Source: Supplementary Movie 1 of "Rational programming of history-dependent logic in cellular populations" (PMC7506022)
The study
The authors engineer E. coli with DNA scaffolds that recombinases (integrases) invert or excise, so that which gene is expressed should depend on the order in which chemical inputs arrive.

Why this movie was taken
It follows one program, 2SP9, over time in living cells. E. coli DH5alphaZ1 carries a controller plasmid (anhydrotetracycline, aTc, induces Bxb1 integrase; arabinose induces Tp901-1 integrase) and a target scaffold in which BFP, RFP and GFP genes are each assigned to a different DNA state. Single panel, merged BFP (blue), RFP (red) and GFP (green) channels, of one narrow mother machine chamber (chambers 1 × 1 × 25 µm) at 37 °C in flowing LB; the cell at the top is the one trapped and measured. Schedule: 30 min without inducer, 3 h aTc, then arabinose. The printed clock (hours:minutes) runs from 00:00 to 09:50, about 10 min per frame over 60 frames; the inducer is printed under it. 60x objective; no scale bar.

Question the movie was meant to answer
Does reporter expression in the cells change as the inducers are switched, and if so how, how fast and in how many of the cells?

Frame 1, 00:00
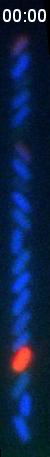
Each cell in this chamber carries a DNA memory device. The controller plasmid makes Bxb1 integrase when aTc relieves TetR repression, and Tp901-1 integrase when arabinose activates its promoter. In other work, these serine integrases recombine paired attachment sites, and without a partner directionality factor the reaction is practically irreversible in cells (PMC5310728). Daughters therefore inherit the rearranged scaffold, and the fluorescent protein they make reports its state. LB feeds the file from the open end, so as cells divide, progeny are pushed out while the top cell stays trapped. The experiment asks whether aTc, then arabinose, moves cells through successive states. The visible response should lag recombination, because new protein must be made and mature, and old protein is lost mainly by dilution through growth.

No inducer is present yet, and most of the roughly 18 cells express BFP, which suggests that BFP marks the unrecombined scaffold. None is clearly GFP-positive. One cell near the open end is strongly RFP-positive among BFP neighbours, so it probably recombined earlier through leaky integrase expression. The trapped top cell and another further down show weak RFP together with BFP, and in the trapped cell the BFP is about half as bright as in its neighbour. They may hold a mixture of unswitched and already switched scaffold copies, so the measured cell is not a clean example of the BFP majority.

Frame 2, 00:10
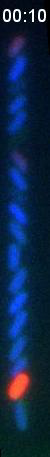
The cells are growing and pushing their file outward while each keeps its reporter state, as expected with no inducer present. The trapped cell barely moves, and displacement increases steadily toward the open end, as it should when every cell along the file elongates. The RFP-positive cell has moved outward, and the two BFP cells at the mouth have been carried off by the flow. From the top cell to the RFP-positive cell, the file lengthened by roughly 8% with no clear division. That suggests doubling in about 80–90 min, slow for LB at 37 °C, though one interval is a rough guide. Slow growth would also slow the dilution of old protein after a switch.

The dark gaps lengthen along with the file, so they probably hold weakly fluorescent cells, and the visible cells may undercount the population. No cell has newly gained RFP or GFP. The strong RFP-positive cell is nearing the exit, so its disappearance would mean washout, not reversal of its DNA state.

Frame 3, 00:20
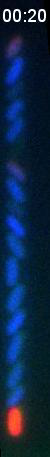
The file is still growing without inducer, and every cell I can follow keeps its reporter state: the BFP cells stay BFP-positive, the two dim cells keep their weak RFP, and none gains GFP. This is what an uninduced scaffold should do, since without integrase nothing rearranges the DNA.

Growth has displaced the strong RFP-positive cell to the front of the file, and the BFP cell that lay beyond it has been washed out. From the trapped cell to the RFP cell, the file lengthened by about 10%, again with no clear division, giving a doubling time near 70 min. That is slightly faster than my earlier estimate, though the two may not differ within measurement error. The cells between them are the same ones, slightly longer and further apart.

The RFP cell itself lengthened only about 7% over these 20 minutes, so little of its RFP would have been diluted. It stays very bright, but part of its signal is at the display ceiling, so this does not tell us whether it is still making RFP. Its RFP-negative neighbours argue that its state is private to its lineage, not a chamber-wide response.

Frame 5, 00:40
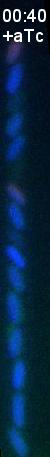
ATc has now reached the chamber, but no cell has visibly changed state after about 10 minutes. BFP persists in the BFP cells, the trapped cell and its dim relative keep their weak RFP, and none has gained GFP. That is too early to judge Bxb1: aTc must enter and release TetR, then integrase must be made and recombine the scaffold, and any new reporter must mature. Even if the DNA has already flipped in some cells, existing BFP would mask it until growth dilutes it.

The strong RFP cell was gone by 00:30, with the BFP cell behind it. It was already at the front of the advancing file, so this is washout rather than loss of RFP expression, and it removes the one confounding RFP lineage before induction could act.

The cells that remain keep their order and elongate, lengthening the file by roughly 14–17% over 20 minutes. This implies doubling in about 90–100 min, so my 70 min estimate was probably too fast. aTc causes no obvious growth arrest.

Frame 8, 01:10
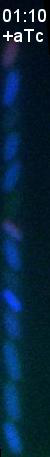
After about 40 minutes of aTc, no cell has clearly changed reporter state. BFP persists in the surviving BFP cells, and the trapped cell and its dim relative have gained no obvious RFP. The nearly dark cell just inward of that relative shows a slight green tint, but one was already faintly there, so I would not call it GFP induction.

Several BFP cells look somewhat paler, though the brightest stays strong. If Bxb1 had just stopped BFP synthesis, growth alone would by now have removed under a fifth of the old protein, so the paling is compatible with early recombination but does not demonstrate it.

Growth continues under aTc: the tracked file lengthened by roughly 20–23%, implying doubling in about 100–110 minutes, with faster outward movement later in the interval. The BFP cell next to the trapped one elongated noticeably without clearly dividing, and two BFP cells washed out at the mouth. Slow growth will probably delay any visible loss of BFP.

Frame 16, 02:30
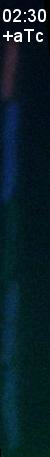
The surviving BFP cells are growing much faster and paling as they lengthen, and faint RFP is now appearing in them. The one beside the trapped cell lengthened about 2.7-fold, and the next two BFP cells nearly threefold, a doubling time near 50–55 min. BFP concentration in all three fell by more than half, yet the first cell's total BFP rose only by about a quarter, which fits old protein being diluted with little replacement. Until they washed out, the brightest BFP cell and the second weak RFP cell scarcely elongated and kept their signal, which argues against bleaching as the main cause.

RFP rises just above background in all three BFP cells by about 02:20–02:30, two hours after aTc was shown, while a growing dark cell lying between two of them gains none. Faster growth alone could lower BFP but would not add RFP, so Bxb1 has probably begun moving scaffold copies from BFP to RFP expression. The RFP is still very weak.

The trapped cell lengthens while its RFP stays roughly steady and its BFP fades, so it is probably still making RFP.

No division is clear. These may be small, starved cells leaving lag, although filamentation is possible. My earlier file-wide doubling times therefore mixed recovering cells with nearly non-growing ones.

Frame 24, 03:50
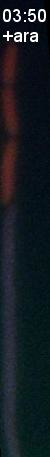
The trapped lineage has switched from barely holding its RFP to making it quickly. Its total length grew about 2.8-fold, a doubling near 55 min, yet RFP became more concentrated, so synthesis outpaced dilution. The cell divided by 03:00 and its inner daughter by 03:50; all three descendants are RFP-positive and their BFP is nearly gone. The rise began before arabinose was shown, so it belongs to the aTc phase. Because this lineage had weak RFP at the start, it could reflect recovered expression from an already rearranged scaffold, or Bxb1 switching its remaining BFP copies.

The BFP cells are the better test, and they agree. In the adjacent one, total RFP climbs about sevenfold from 02:30 to 03:40 while its length little more than doubles and its BFP keeps fading. The next BFP cell outward also gained RFP by 03:00, shortly before washing out, whereas the dark cell between them gained none. That fits Bxb1 moving scaffold copies from BFP to RFP expression over two to three hours after aTc. No cell has gained clear GFP.

The adjacent cell is now over six times its initial length without visible division, so filamentation is likelier than the simple lag exit I favoured. The cells beyond it have washed out.

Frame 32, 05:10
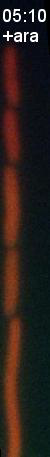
The trapped lineage is beginning its arabinose response: GFP appears alongside RFP in some cells but not others. The trapped cell's sister takes on a mixed RFP/GFP signal, faintly from about 04:20 and clearly by 04:40, some 50–70 min after the scheduled switch to arabinose, and divides by 05:10 into two similarly mixed daughters. The outermost relative follows clearly by 05:00. The trapped cell divides by 04:40, and both its daughters stay nearly pure RFP and brighten. The sister changed before the cell farther out, so the greenish haze toward the mouth cannot explain this.

Tp901-1 has probably recombined scaffolds independently in each cell, with daughters inheriting the result. RFP keeps rising in all of them although they double about every 50–60 min, which implies continued RFP synthesis or late maturation, with only some scaffold copies switched.

The BFP filament gained more RFP by 04:20 but washed out by 04:30, so the best aTc test cell never revealed an arabinose response.

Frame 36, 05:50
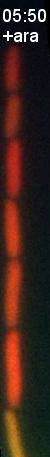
The lineage is responding to arabinose unevenly: the outermost relative gains strong GFP while RFP rises again in the others. That relative turns from a mixed to a GFP-rich signal from 05:30 to 05:50, beyond what the haze at the mouth explains, so Tp901-1 has probably switched many of its scaffold copies.

The sister's daughters instead brighten mainly in RFP, with GFP roughly steady. Holding GFP steady while the inner one grows about 1.5-fold requires new GFP, so a minority of its scaffold copies has probably switched while unswitched copies go on making RFP.

Growth slows unequally. The trapped cell's inner-file sister elongates only about 5% in 40 minutes and the outer of the mixed daughters about 15%, yet RFP rises about 1.5-fold in the first and nearly doubles in the second. Reduced dilution lets RFP accumulate, but gains this large also need active synthesis or maturation. The inner mixed daughter divides by 05:40 and brightens despite its growth, so its synthesis probably rose too. The trapped cell divides by 05:20; its outer daughter gains a slight GFP tint, while the cell retained at the top remains mainly RFP-positive.

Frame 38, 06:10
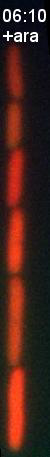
The lineage holds its mixed RFP/GFP state, but growth rate now separates two cells that share the same inheritance. The daughters of the mixed cell that divided by 05:40 sit side by side and began this interval equally RFP-bright: the inner one lengthens about 13% in 20 minutes and gains RFP, while the outer lengthens about 30%, a doubling in about 50 minutes, and stays dimmer. That fits faster dilution in the outer sister, without requiring a different DNA state, though unequal synthesis could contribute. The trapped cell lengthens about 15%, its outer daughter only a few per cent, and the bright RFP cell beyond them hardly at all, so slow growth is not specific to strong RFP.

The GFP-rich relative was gone by 06:00; it was already at the mouth, so this is washout, not GFP loss. None of the six remaining cells has become GFP-rich, some 2 h 40 min after the scheduled arabinose switch. Tp901-1 may have acted late, or on few scaffold copies, in them. In other E. coli, the arabinose system switches on at variable times between cells, chiefly when arabinose is below saturation (PMC3935871), which could contribute.

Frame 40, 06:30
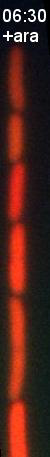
The lineage is still making RFP three hours after the scheduled arabinose switch, and no cell has become GFP-rich. The outer of the two youngest mixed sisters, previously the dimmer, lengthens only about 15–20% in 20 minutes, down from about 30%, and its RFP brightens toward that of its sister. Slower dilution would help retain RFP, but a brighter signal in a longer cell also requires newly made or newly matured protein. This supports growth rate, rather than a different DNA state, as the main cause of the earlier difference.

The trapped cell lengthens about 20%, a doubling near 70 minutes, while its modest RFP rises slightly, so production at least balances dilution. Its outer daughter scarcely grows but brightens by about a fifth, still mixed. The RFP-rich cell beyond does not measurably lengthen and still gains roughly a tenth, so both stalled cells go on making or maturing RFP.

No division is clear. Tp901-1 has probably left RFP-producing scaffold copies in these cells, though lingering RFP could also mask a recent switch.

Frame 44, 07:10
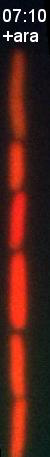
The trapped cell is gaining a little GFP while it still makes RFP. It lengthens about 40% in 40 minutes, a doubling near 80 minutes, yet its RFP concentration rises by roughly a tenth, so RFP production still outpaces dilution. GFP concentration rises faster, by about 40%, most of it from about 06:50, and shifts its signal slightly toward GFP. The neighbouring cell with stronger RFP shows no such rise, so this is not spill-over from RFP. Tp901-1 has probably recombined some of its scaffold copies, more than three hours after the scheduled switch, while others keep expressing RFP.

Its outer daughter gains RFP without measurable elongation, so protein is still being made or maturing with little dilution. The RFP-rich cell beyond does not elongate, and its signal is nearing the display ceiling, so further accumulation would be hard to see. These stalled cells lie between growing ones, which argues against a simple nutrient gradient from the mouth and suggests cell-specific growth limits.

The outer mixed sister lengthens about 20% by 07:00 and divides by 07:10; both daughters brighten. The outermost bright RFP cell washed out by 06:50. No remaining cell is GFP-rich.

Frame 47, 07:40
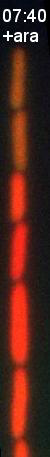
The trapped lineage is now shifting from RFP toward GFP, the clearest arabinose response yet in the retained cells. The trapped cell divides by 07:20, and both daughters turn progressively more GFP-rich through 07:40, most noticeably in the last 10 minutes. Their combined length grows about 35%, a doubling near 70 minutes, while GFP concentration rises by about half and RFP concentration holds nearly steady. Both proteins are therefore being made or matured against dilution, but GFP is gaining.

The similar daughters suggest that their mother had already begun switching before division, with Tp901-1 recombining some scaffold copies. That would be a late response, becoming obvious about four hours after the scheduled arabinose switch. The steady RFP points to copies that still express RFP, or to RFP still maturing, not just to inherited protein.

The next two cells outward do not measurably grow and stay strongly RFP-positive, and those beyond lengthen only about 5–10%. Poor growth preserves their RFP and may also limit integrase or GFP production, so their DNA state remains unclear.

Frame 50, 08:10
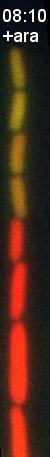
The trapped lineage is still switching toward GFP, and it is dividing as it does so. The cell retained at the top divides by about 08:00 and its outer sister by 08:10, leaving four cells that all become more GFP-rich. Their combined length grows about 38%, a doubling near 65 minutes, and their total GFP more than doubles, so continued synthesis or maturation is required. RFP is still present in all four. Their total RFP also rises by about 30%, so the RFP is not merely old protein: some scaffold copies probably still express it, or RFP is still maturing.

The response is also diverging: the inner pair is more GFP-rich relative to RFP than the outer pair, although the outer branch grew at least as fast. Dilution therefore does not explain the difference. Unequal inheritance of recombined scaffold copies, or further Tp901-1 recombination after their mothers separated, could. In other E. coli, partly recombined plasmid populations do segregate unevenly over generations (PMC6511857).

The RFP-rich cells beyond do not measurably elongate and gain no clear GFP; the switching lineage's growth pushes them outward. Switching and active growth now coincide, but the direction of cause is unclear.

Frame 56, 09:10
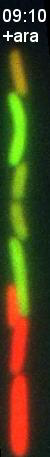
The two recently divided sister pairs now split in reporter expression: one cell in each becomes strongly GFP-positive while its partner lags. The trapped cell's outer sister lengthens about 1.9-fold in an hour, yet GFP climbs steeply and RFP fades, so most of its scaffold copies have probably switched. The outermost of the four follows after roughly doubling in length. Its inner sister also doubles and divides by 09:00; the daughters are GFP-rich but dimmer, so growth rate cannot explain that difference. Unequal inheritance of recombined plasmids, or further Tp901-1 action, probably does.

The trapped cell lengthens only about 20%. Its GFP rises until about 08:50 and then levels off, while its RFP climbs by about a fifth, so from 08:40 its balance drifts back toward RFP. Irreversible recombination need not have reversed; the cell probably holds both switched and unswitched copies, both still expressed.

The RFP-rich cells beyond still do not elongate. The nearest turns slightly mixed, but glow from the GFP-rich cell alongside could contribute. The outermost washed out by 08:40.

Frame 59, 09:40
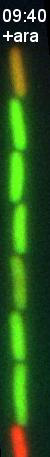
The switched branch of the trapped lineage is completing its move from RFP to GFP while growing and dividing. The trapped cell's outer sister divides by 09:20–09:30 and the outermost GFP-rich cell by 09:30; all four daughters lose RFP. The outermost pair gains GFP while its branch grows about 40%, so GFP production outpaces dilution there. The other pair is already at the display ceiling for GFP, so its further gain cannot be judged.

The two cells between these pairs are most informative. Both lengthen about 35–40%, yet the inner becomes strongly GFP-positive while GFP in the outer only holds steady, leaving it much dimmer. RFP in the outer falls by about a quarter, close to what dilution alone would do, so its RFP synthesis has probably nearly stopped. With growth matched, unequal inheritance of switched copies or later Tp901-1 action remains likely, though differing expression per copy is possible.

The trapped cell grows only about 7% and stays mixed, so the measured cell lags its close relatives, probably because RFP-producing copies persist. The one RFP-rich cell left at the mouth shows only slight GFP away from its neighbour, so its stronger mixed tint was probably glow. The others washed out, which exaggerates the chamber's apparent switch.

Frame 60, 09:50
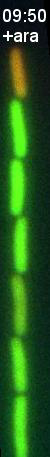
The switched branch keeps making GFP as it grows. Its five complete cells lengthen about 10% in 10 minutes, a doubling near 65–90 minutes. The brightest are at the display ceiling for GFP; the GFP-rich cell below it fades by about 6%, somewhat less than this growth alone would cause, so GFP synthesis probably continues. The dimmest of the five gains at most a trace of GFP. Its RFP is now as low as in the GFP-rich cells, so it differs by having less GFP rather than more RFP. No division is clear.

The trapped cell barely elongates and stays mixed with strong RFP, so it probably still carries RFP-producing scaffold copies more than six hours after the scheduled arabinose switch. The last RFP-rich cell has washed out, pushed from the mouth by growing neighbours, without becoming GFP-rich.

All seven visible cells descend from the one trapped cell, which already had weak RFP alongside its BFP before aTc. This lineage lost BFP, gained RFP and then, late and unevenly, GFP, so it passed through the programmed order from a mixed start. The cleaner BFP-to-RFP evidence comes from BFP cells that washed out before any arabinose response.

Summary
Each E. coli cell carries a DNA scaffold whose arrangement decides which fluorescent protein it makes: aTc induces Bxb1 integrase and arabinose induces Tp901-1. Reporters lag the DNA change because new protein must mature and old protein is lost mainly by dilution through growth. Before inducer, most cells were BFP-positive, one was strongly RFP-positive, and the trapped cell had weak RFP alongside BFP. Growth was slow until about 01:10, then sped up under aTc (from 00:30) as BFP faded. Faint RFP appeared in the three remaining BFP cells by about 02:20–02:30, and by 03:50 the trapped cell's BFP neighbour and the trapped lineage were both clearly RFP-positive. After the arabinose switch (scheduled 03:30, printed from 03:50), some of the trapped cell's descendants gained GFP from about 04:20–04:40, and one was GFP-rich by 05:50 before washing out. In the trapped cell GFP rose slowly from about 06:50 while RFP was still being made; its descendants shifted clearly to GFP from 07:40 while growing and dividing. At 09:50, five of seven visible cells were GFP-rich, one had less GFP with equally low RFP, and the trapped cell was still mixed with strong RFP.

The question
Largely yes, within one small chamber. Expression changes in the programmed order: mostly BFP (00:00, 01:10), then RFP (03:50, 05:50), then mostly GFP (09:50). BFP-to-RFP became detectable about two hours after aTc and obvious after three. It was seen in all three BFP cells still in view, while a dark cell between them gained no RFP; the longest-followed, a filament, washed out by 04:30. GFP first appeared about 50–70 minutes after the scheduled arabinose switch, but in the trapped cell began rising after more than three hours, was obvious by four, and dominated its relatives by about six. Five of the seven final cells are GFP-rich, but all seven descend from one cell, so this is not a population frequency. That lineage went from mixed BFP/RFP to RFP to GFP; no lineage starting from BFP alone was followed through all three states, and the trapped cell did not finish switching. There is no uninduced control, fluorescence does not read DNA directly, and the brightest RFP and GFP signals reach the display ceiling.

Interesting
Sisters diverged after division: from 08:10 to 09:40, cells with similar growth differed strongly in GFP. Unequal inheritance of recombined plasmid copies is likely (moderate confidence) and occurs with other integrase-switched plasmids (PMC6511857), although further Tp901-1 action or differing expression could contribute. Sequencing scaffolds from sorted cells, or repeating with a single-copy chromosomal scaffold, would test this.

Switching coincided with growth. RFP-rich cells that barely elongated never became GFP-rich, while growing neighbours switched. RFP kept rising in the trapped cell as GFP appeared, so its switch was partial, not all-or-none. Slow growth may preserve RFP and limit integrase or GFP synthesis, or switching cells may simply be healthier (low to moderate confidence; few cells). Varying growth rate with the medium, with an integrase reporter, would help separate these.

RFP was present before aTc, strongly in one cell and weakly, with BFP, in the trapped one. Leaky Bxb1 or earlier exposure could explain it, so the trapped lineage's later RFP rise may combine recovered expression with new switching (moderate confidence). Genotyping uninduced cells, and a Bxb1-less control, would test this.

